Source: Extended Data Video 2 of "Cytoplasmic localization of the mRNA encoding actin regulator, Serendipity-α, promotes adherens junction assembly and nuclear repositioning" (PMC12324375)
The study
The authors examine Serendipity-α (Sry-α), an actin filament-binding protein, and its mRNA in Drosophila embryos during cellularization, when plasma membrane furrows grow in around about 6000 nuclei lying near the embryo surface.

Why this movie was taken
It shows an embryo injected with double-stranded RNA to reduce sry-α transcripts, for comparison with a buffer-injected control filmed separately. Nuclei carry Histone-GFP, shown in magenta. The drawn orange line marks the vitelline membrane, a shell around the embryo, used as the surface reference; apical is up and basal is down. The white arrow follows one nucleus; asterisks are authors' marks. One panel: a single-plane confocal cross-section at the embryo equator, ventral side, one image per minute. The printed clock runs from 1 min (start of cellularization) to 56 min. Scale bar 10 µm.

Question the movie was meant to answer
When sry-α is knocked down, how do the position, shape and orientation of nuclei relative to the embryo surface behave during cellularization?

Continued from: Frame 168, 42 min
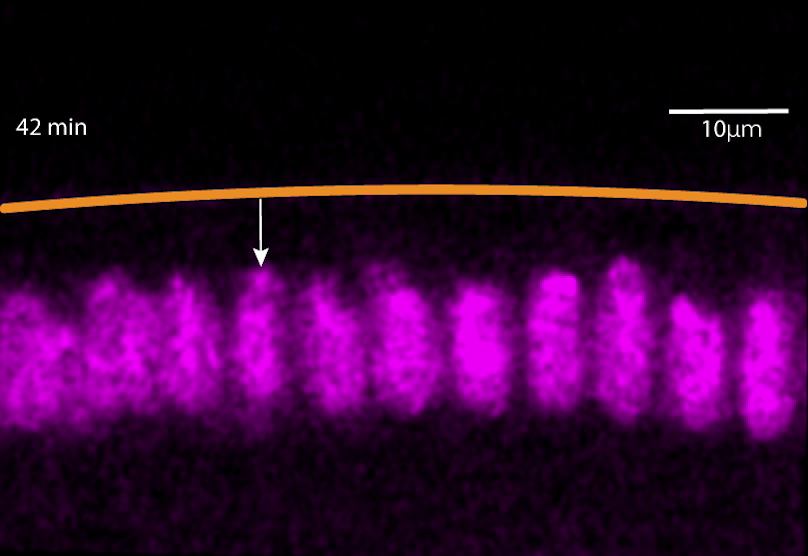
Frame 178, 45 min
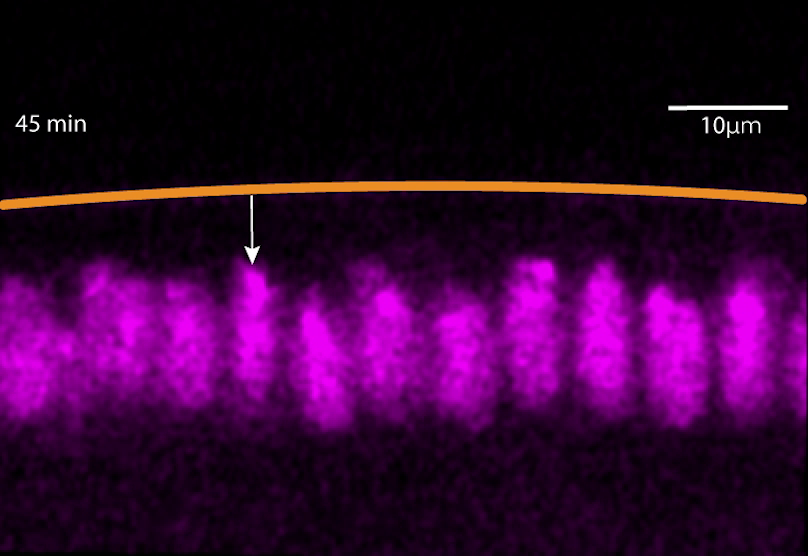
The nuclei no longer hold one level: some move basally while others stay shallow or rise. The arrowed nucleus's nearest far-end neighbour descends progressively from 43 min. By 45 min its dense apex is about 2 µm lower and its base about 1.5 µm lower, while it slants with its base toward the far end. Movement at both ends favours real descent with tilt over elongation, despite a faint apical wisp that leaves some sectioning effect possible. The third nucleus beyond the arrowed one also drops by about 1 µm.

The arrowed nucleus keeps its apex near 6–6.5 µm below the vitelline membrane and narrows, and the fourth nucleus beyond it rises apically by nearly 1 µm. Descent is the normal direction: in the buffer-injected and control-morpholino embryos the whole row now sinks together, to about 9.5–10.5 µm. The nuclei that stay up are therefore the more abnormal ones here, and apical depths are spread more widely than in either control.

Spacing tightens beyond the arrowed nucleus, because the far-end nuclei slide about 2 µm but it moves under 1 µm. Crowding could add to the unevenness, and weakened furrow actin might make that easier, but furrows are unlabelled.

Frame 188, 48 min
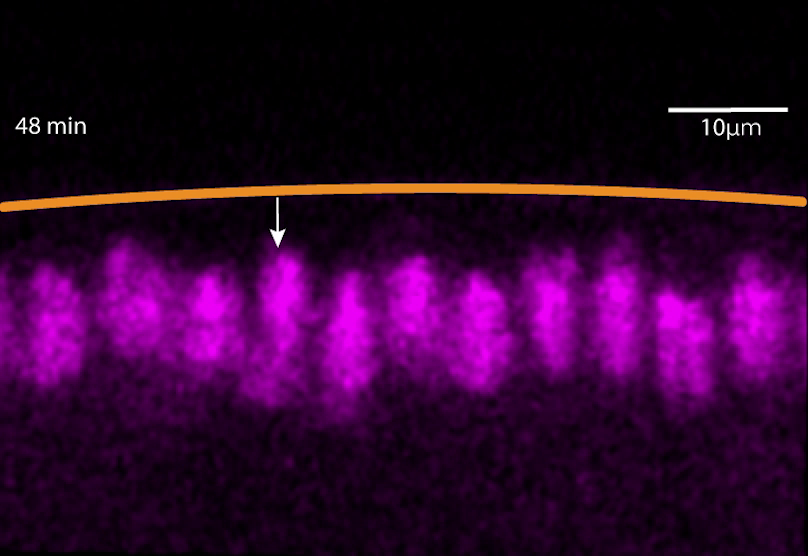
The nuclear layer reverses and moves toward the embryo surface, just when nuclei should be going deeper. The arrowed nucleus's apex rises from about 6 to 5 µm below the vitelline membrane. Along the row apices end about 1 µm and bases about 2.5 µm shallower, the rise building from 46 min and fastest in the last minute. In the buffer-injected and control-morpholino embryos apices sink by about 1–1.5 µm over these minutes, so basal movement here is not just delayed but undone. The row's sideways slide also reverses, so cortex or whole-embryo movement could contribute. Bases move more than apices, so many nuclei look shorter, from real shortening or tilt through the section.

Differences between nuclei persist. The arrowed nucleus's nearest far-end neighbour recovers by about 2 µm at both dense ends, leaving a faint tail deep, whereas the sixth beyond the arrowed one stays about 8 µm down apically. A faint chromatin body appears under the arrowed nucleus from 47 min, probably an overlapping neighbour or its own base bending. Furrows weakened by loss of Sry-α may fail to hold nuclei at depth; that is a guess, since only chromatin is labelled.

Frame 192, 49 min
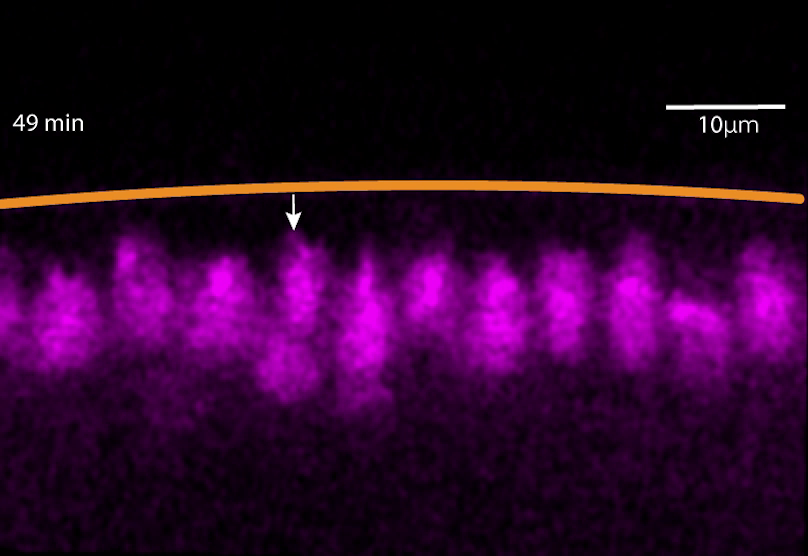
The layer keeps rising and becomes uneven in depth: most nuclei sit shallower while chromatin next to the arrowed nucleus stays deep. The arrowed nucleus's apex rises by about 0.5–1 µm, to 4–4.5 µm below the vitelline membrane. The faint body beneath it strengthens into a rounded mass about 5 µm wide, set off by a dim waist and offset away from the far end. Its size and outline now favour a separate, lower nucleus over simple bending, although a dumbbell-shaped nucleus remains possible. It probably entered the section rather than dropping from the row, because its base hardly moves.

The nearest far-end neighbour is drawn into a thin apical spike, about 2 µm higher, while a faint lobe remains deep. Apical pulling by microtubules, or crowding in poorly supported furrows, could stretch it this way. The third nucleus beyond the arrowed one ends about 1–1.5 µm shallower basally, so shortening or outward movement continues there. The sixth keeps a low, sloping apex. The row again slides about 1 µm in its new direction. Nuclei in the control-morpholino embryo lie about 12 µm below the membrane by now, so the shared basal movement is missing here, not merely disordered.

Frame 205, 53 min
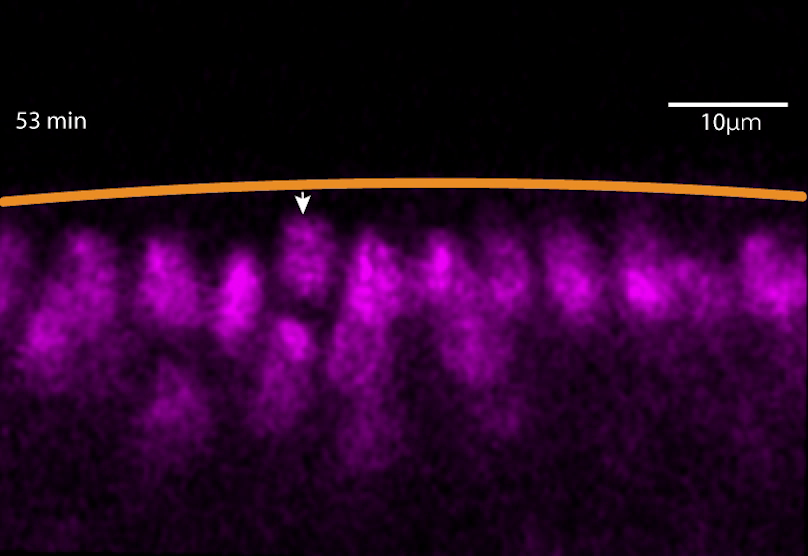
The nuclear layer breaks from one row into several depths, as some nuclei rise close to the surface. The arrowed nucleus climbs to about 2.5 µm below the vitelline membrane, roughly 4 µm higher than at 45 min, while the mass beneath it deepens by 2–3 µm. A dark gap opens between them at 52 min, favouring two nuclei over a dumbbell. Its nearest far-end neighbour and the third beyond it also become stacked profiles. Another body, about 15–20 µm deep on the other side, strengthens almost in place from 50 min, so it probably entered the section rather than being seen to fall.

Farther along, nuclei stay level but shorten, their bases about 2.5–3.5 µm shallower and apices about 1 µm or less, through tilt or real shortening. The control-morpholino embryo at this time still has one upright row, about 12–13 µm deep. Rising nuclei and stacking are therefore not the normal course on this side of the embryo. Poorly supported furrow actin may let nuclei slip past one another. In other work, reduced F-actin makes some furrows regress and leaves several nuclei in one cell (PMC3820746), which would remove the wall between stacked nuclei, but no furrow is visible here.

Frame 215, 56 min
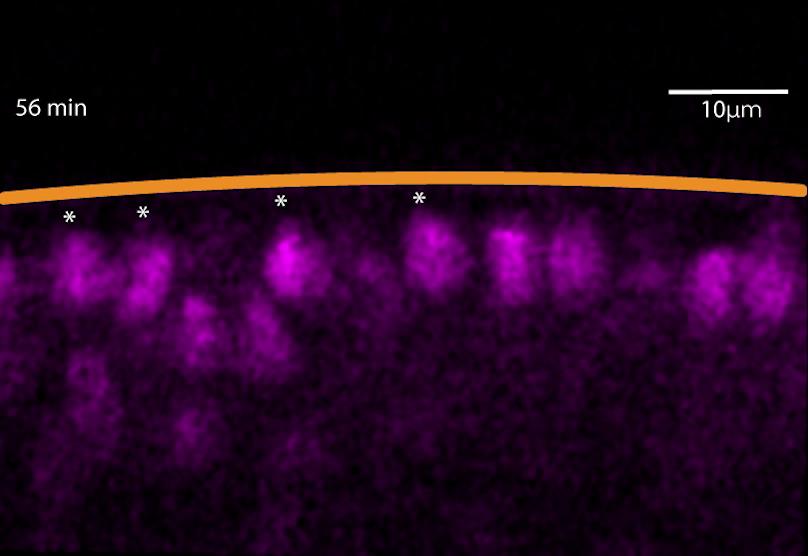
The nuclear layer stays broken into several depths, so the multilayering at 53 min is not a passing tilt. Until 55 min, the formerly arrowed nucleus, now under the third asterisk, remains above its separate deeper partner. Its nearest far-end neighbour resolves into an upper nucleus and a body below, strengthening the case for stacked nuclei over single stretched ones. The asterisks sit over nuclei whose apices lie only about 3–5 µm from the vitelline membrane, whereas the control-morpholino embryo has its row near 14 µm.

The abrupt change comes at 56 min. If the asterisks follow the same nuclei, unmarked places flanking the third lose their shallow nuclei. In one gap, chromatin now begins about 9–10 µm below the vitelline membrane. That could be a nucleus dropping about 5 µm, but so rapid a rearrangement could equally be tissue shifting through the section, and the row does jump sideways. Nuclei left near the surface are rounder, about 6 µm tall; many have lost their columnar form.

Poorly supported furrow actin probably lets nuclei rise and slip past one another. The unindented shallow row argues against an advanced ventral furrow, though not against its onset.

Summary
The syncytial embryo encloses about 6000 nuclei in cells by growing furrows between them. Normally, nuclei elongate and then the whole row moves basally; this experiment tests whether that positioning needs Sry-α, which supports furrow actin. At 1 min the nuclei form one row of compact profiles about 4–5 µm across, 5–6 µm below the vitelline membrane. They swell and elongate, mainly basally after 7 min, reaching about 8 µm tall at 25 min and about 10 µm by 37–42 min. The row stays single and upright while apices slowly deepen to about 8 µm by 40–42 min, despite sideways sliding and brief changes in apical shape.

Then the row fails to go deeper. At 42–45 min some nuclei descend while others stay up, and from 46 min the layer rises. By 49–53 min stacked profiles appear, and the arrowed nucleus comes within about 2.5 µm of the membrane. At 56 min nuclei occupy several depths, the shallow ones shorter and rounder. Weak furrow actin could explain this, but neither furrows nor actin is visible.

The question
The movie's opening card names a sry-α morpholino, not double-stranded RNA, so it reports reduced Sry-α by a different route. Shape: nuclei elongate much as in the control-morpholino embryo until about 40 min. Position: they start at similar depth, but control apices sink to about 10 µm at 45 min and 13–14 µm at 53–56 min, whereas here the typical apex rises from about 8 µm (40–42 min) to 5 µm (53–56 min), with some nuclei left 10 µm or deeper. Orientation: the row is upright until about 45 min; then one nucleus clearly slants and several profiles become stacked. The buffer-injected control also sinks, to about 13–14 µm. A separate sry-α RNAi movie shows shallow sinking, more widespread tilting, and nuclei rising late, so two reagents agree and an off-target effect is less likely. Each movie shows one embryo, knockdown is unmeasured, and one plane cannot always separate movement from entering the section.

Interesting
1. Order lasts about 40 min, then basal movement reverses. In normal embryos furrows pass a third of the nuclear length by 20 min and speed up near 30 min (PMC4958320), so mere contact with furrows does not explain the late onset. Deep furrows may be needed to hold nuclei down, or the shortage of Sry-α may build up late. The timing is clear; the reason is a guess. Imaging membrane, F-actin and Sry-α together with nuclei would test it.

2. Nuclei rise and stack (46–56 min). Reduced F-actin is known to make some furrows regress, leaving several nuclei per cell (PMC3820746); shared cells would let nuclei slip past one another. I am fairly sure of the rise, less of the shortening, since tilt could mimic it and apparent height also falls late in the controls, where deep chromatin dims. Three-dimensional tracking with membrane and nuclear envelope markers would separate these.

3. Apical knobs appear and vanish within minutes (31–39 min). Control nuclei also carry dense apical caps, and pericentromeric heterochromatin lies apically at this stage (PMC8116211), so much of this is probably normal chromatin cut by the section rather than an effect of losing Sry-α. Envelope pulled by microtubules remains possible; envelope and heterochromatin markers would tell.

